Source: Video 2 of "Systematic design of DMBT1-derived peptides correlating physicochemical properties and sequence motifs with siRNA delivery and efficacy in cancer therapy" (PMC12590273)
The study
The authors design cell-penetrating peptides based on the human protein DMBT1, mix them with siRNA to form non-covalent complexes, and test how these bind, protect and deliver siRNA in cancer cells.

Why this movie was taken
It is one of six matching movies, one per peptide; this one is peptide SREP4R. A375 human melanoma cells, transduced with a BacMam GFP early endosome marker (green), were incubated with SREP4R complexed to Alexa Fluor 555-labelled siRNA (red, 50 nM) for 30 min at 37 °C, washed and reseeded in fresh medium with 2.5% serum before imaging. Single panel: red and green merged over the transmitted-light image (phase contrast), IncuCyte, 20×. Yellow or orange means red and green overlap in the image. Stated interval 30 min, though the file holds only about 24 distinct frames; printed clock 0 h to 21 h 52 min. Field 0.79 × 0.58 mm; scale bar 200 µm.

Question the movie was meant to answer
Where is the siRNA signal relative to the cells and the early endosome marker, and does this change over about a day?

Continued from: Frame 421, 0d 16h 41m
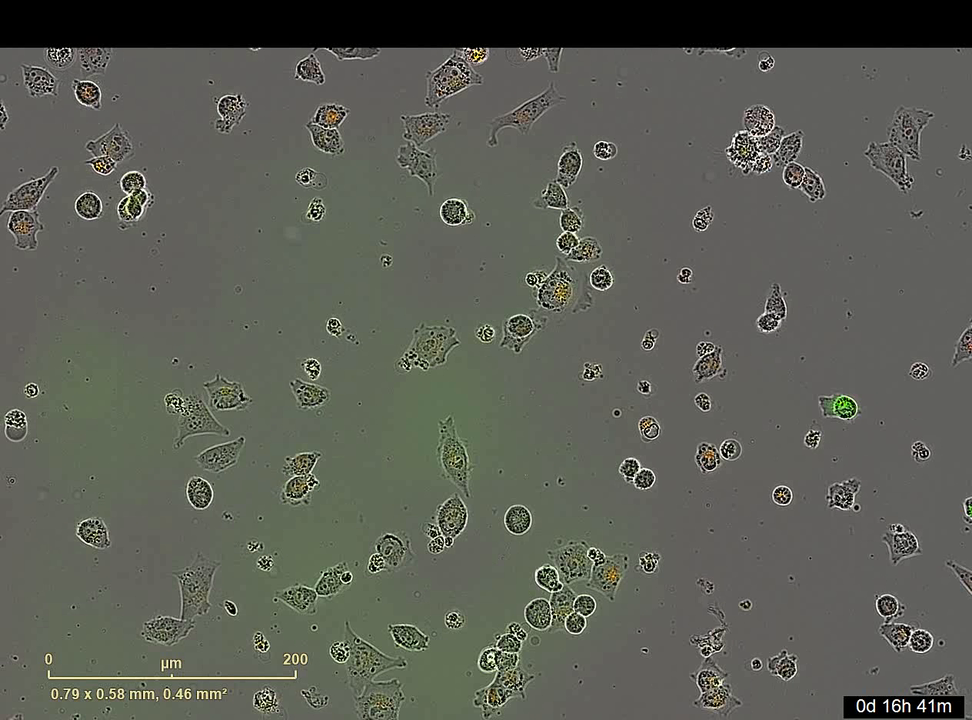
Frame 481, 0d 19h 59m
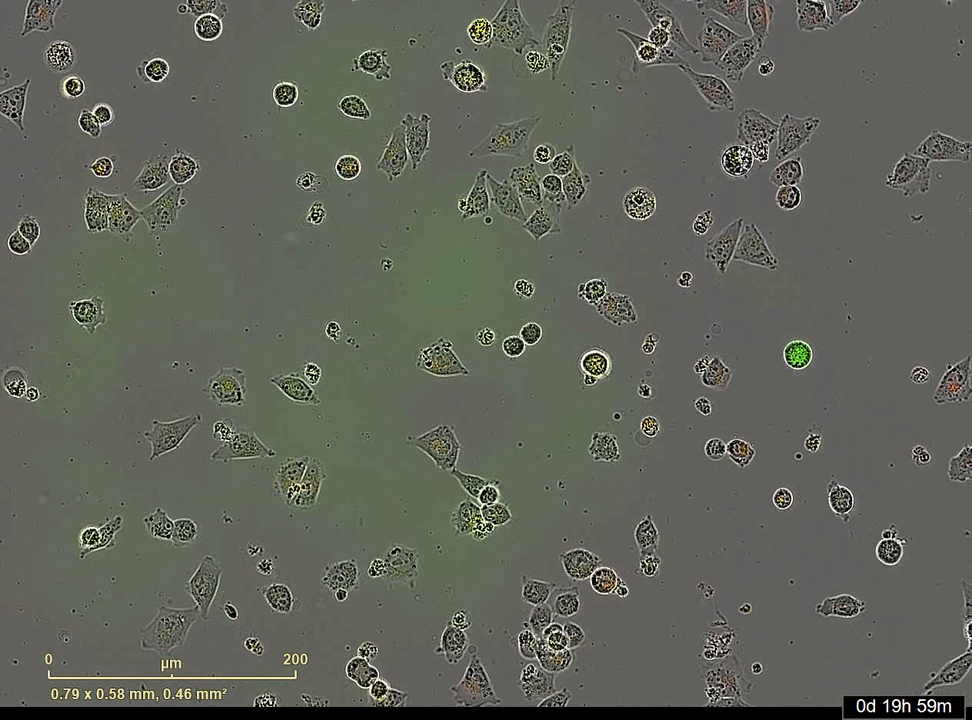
The melanoma cells are completing one round of division and starting another, with siRNA still particulate. The early endosome marker-expressing cell first respread into a tapered shape, then rounded into a smooth sphere with marker spots throughout. It is probably entering mitosis 13 to 15 hours after its precursor divided, though lost adhesion remains possible. It shows no clear siRNA, and its presumed sister has again left the field.

A flat siRNA carrier in the lower cluster has also rounded up, its juxtanuclear patch now scattered through the body. A central cell retracted its lamella, then became two touching round daughters within about an hour. Elsewhere, a probable daughter pair has flattened into triangular neighbours with little visible siRNA, while another adjacent pair keeps patches near their shared border. That contrast fits dilution by uneven inheritance, although degradation or dye loss could contribute.

Some small round carriers remain unchanged, favouring arrest or death. No diffuse cytosolic release is evident.

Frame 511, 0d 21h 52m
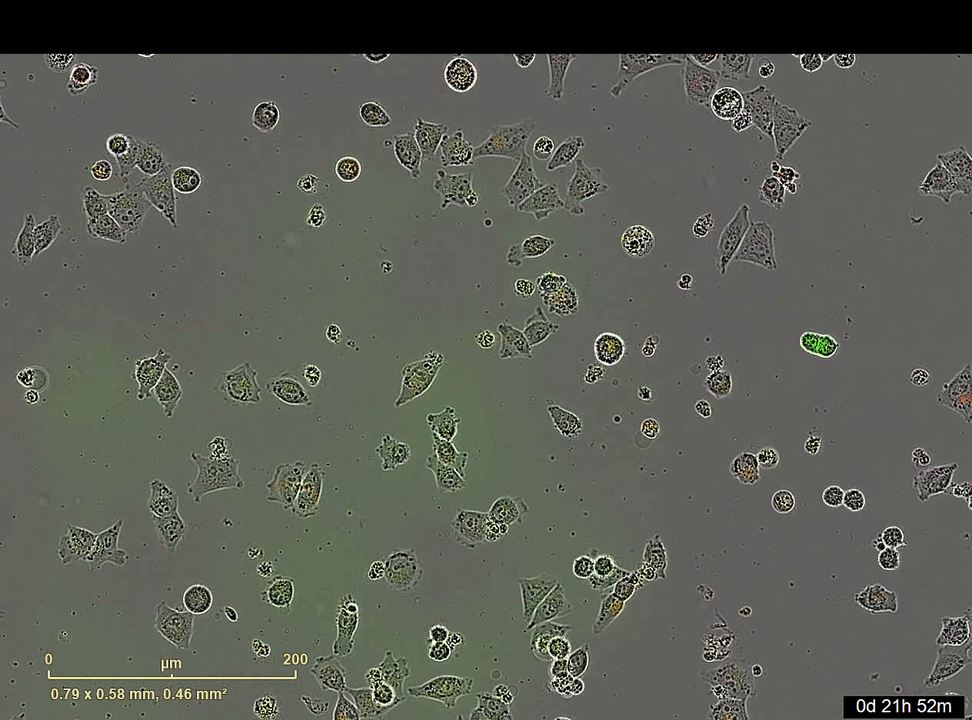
The early endosome marker-expressing cell has divided again: its marked sphere is now a two-lobed body with a dark seam, as expected during or just after cytokinesis. This supports mitosis over lost adhesion and puts the line's cycle at roughly 14 to 17 hours. Both lobes carry marker but no clear siRNA, so this line offers little evidence of early endosomal cargo.

Other melanoma cells keep proliferating. Two pairs of round daughters, one central and one at the left, have flattened into adherent neighbours, and two single rounded cells at the right have probably become touching pairs. In the lower cluster, the rounded siRNA carrier may have respread as a tapered cell that keeps a juxtanuclear patch, although crowding prevents sure tracking. A few spherical carriers remain round.

The central-left pair and a right-edge cell still hold compact perinuclear siRNA. At the end, siRNA is still mainly vesicle-like, with no visible cytosolic release. Many remaining patches show siRNA and marker-channel signal together, but so do stationary round carriers, so this late overlap does not show early endosomes; small escape events also stay unresolved.

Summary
Cationic SREP4R presumably binds siRNA by charge and promotes its endocytosis. In other systems, such cargo passes from early endosomes to late endosomes and lysosomes, and only RNA that escapes can silence its target.

At 0 h, many A375 cells were already attached and carried siRNA in patches beside the nucleus. Small blebbed cells that mostly never spread were probably dying or dead. By 2 h, attached cells were migrating with their siRNA patches. From about 3–4 h they divided repeatedly: carriers rounded up, siRNA puncta scattered through some cell bodies, and daughters respread with patches, sometimes unequal.

The siRNA signal outside the haze roughly doubled by 3 h 20 min, stayed high to about 11 h, then fell to about half. The rise could be vesicle coalescence, focus or dye dequenching. Two stationary round carriers did not show the mid-movie fall, which argues against photobleaching; division may push patches below detection, with degradation, dye loss, export or emigration contributing.

The early endosome marker-expressing cell divided by 6 h 28 min, and a probable descendant divided again by 21 h 52 min, suggesting a cycle of roughly 14–17 h.

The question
The movie answers this partly. siRNA is mainly cell-associated, in perinuclear patches at 0 h and 2 h 2 min and still particulate in carriers at 15 h 51 min and 21 h 52 min, without visible diffuse cytosolic release.

The endosome relationship is largely unresolved. Strong marker is confined to very few cells: siRNA possibly overlaps it in one between 36 min and about 5 h, but some may belong to a neighbour; the piled cells at 10 h 51 min are ambiguous, and the divided cells at 6 h 28 min and 21 h 52 min show no clear siRNA. Elsewhere, early overlap follows the background haze, which also appears in the matching CHP2R movie. After about 11–13 h, patches outside the haze gain marker-channel signal, but so do stationary round carriers, and patches in the CHP2R and HE25 movies. Autofluorescence or display scaling is therefore likelier than SREP4R-driven entry into early endosomes. Late endosomal transfer, surface-bound complexes and small escape events cannot be resolved.

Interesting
1. Some daughter pairs show siRNA in both cells, others mainly in one. Vesicles may partition unevenly, making knockdown vary between sisters. I am moderately confident, since focus and crowding also affect brightness. Confocal tracking with a target-gene reporter in both sisters would test this.

2. At least one round siRNA carrier at the right stays almost stationary all movie without dividing; blebbed at 0 h, it is smooth by 2 h 2 min. It gains signal in both channels until about 20 h, so it could be a dead or arrested cell becoming autofluorescent, and could inflate both uptake and colocalisation. The gain is fairly certain, the cell's state is not. Viability and caspase probes, with dye-free and marker-free controls, would separate these.

3. Several spread cells at 0 h and large spheres at 21 h 52 min contain many vacuole-like bodies. Peptide-induced endolysosomal swelling is possible, but baseline vacuoles or lipid droplets are equally plausible, so my confidence is low. LAMP1, LysoTracker and lipid staining against untreated and peptide-only controls would test this.

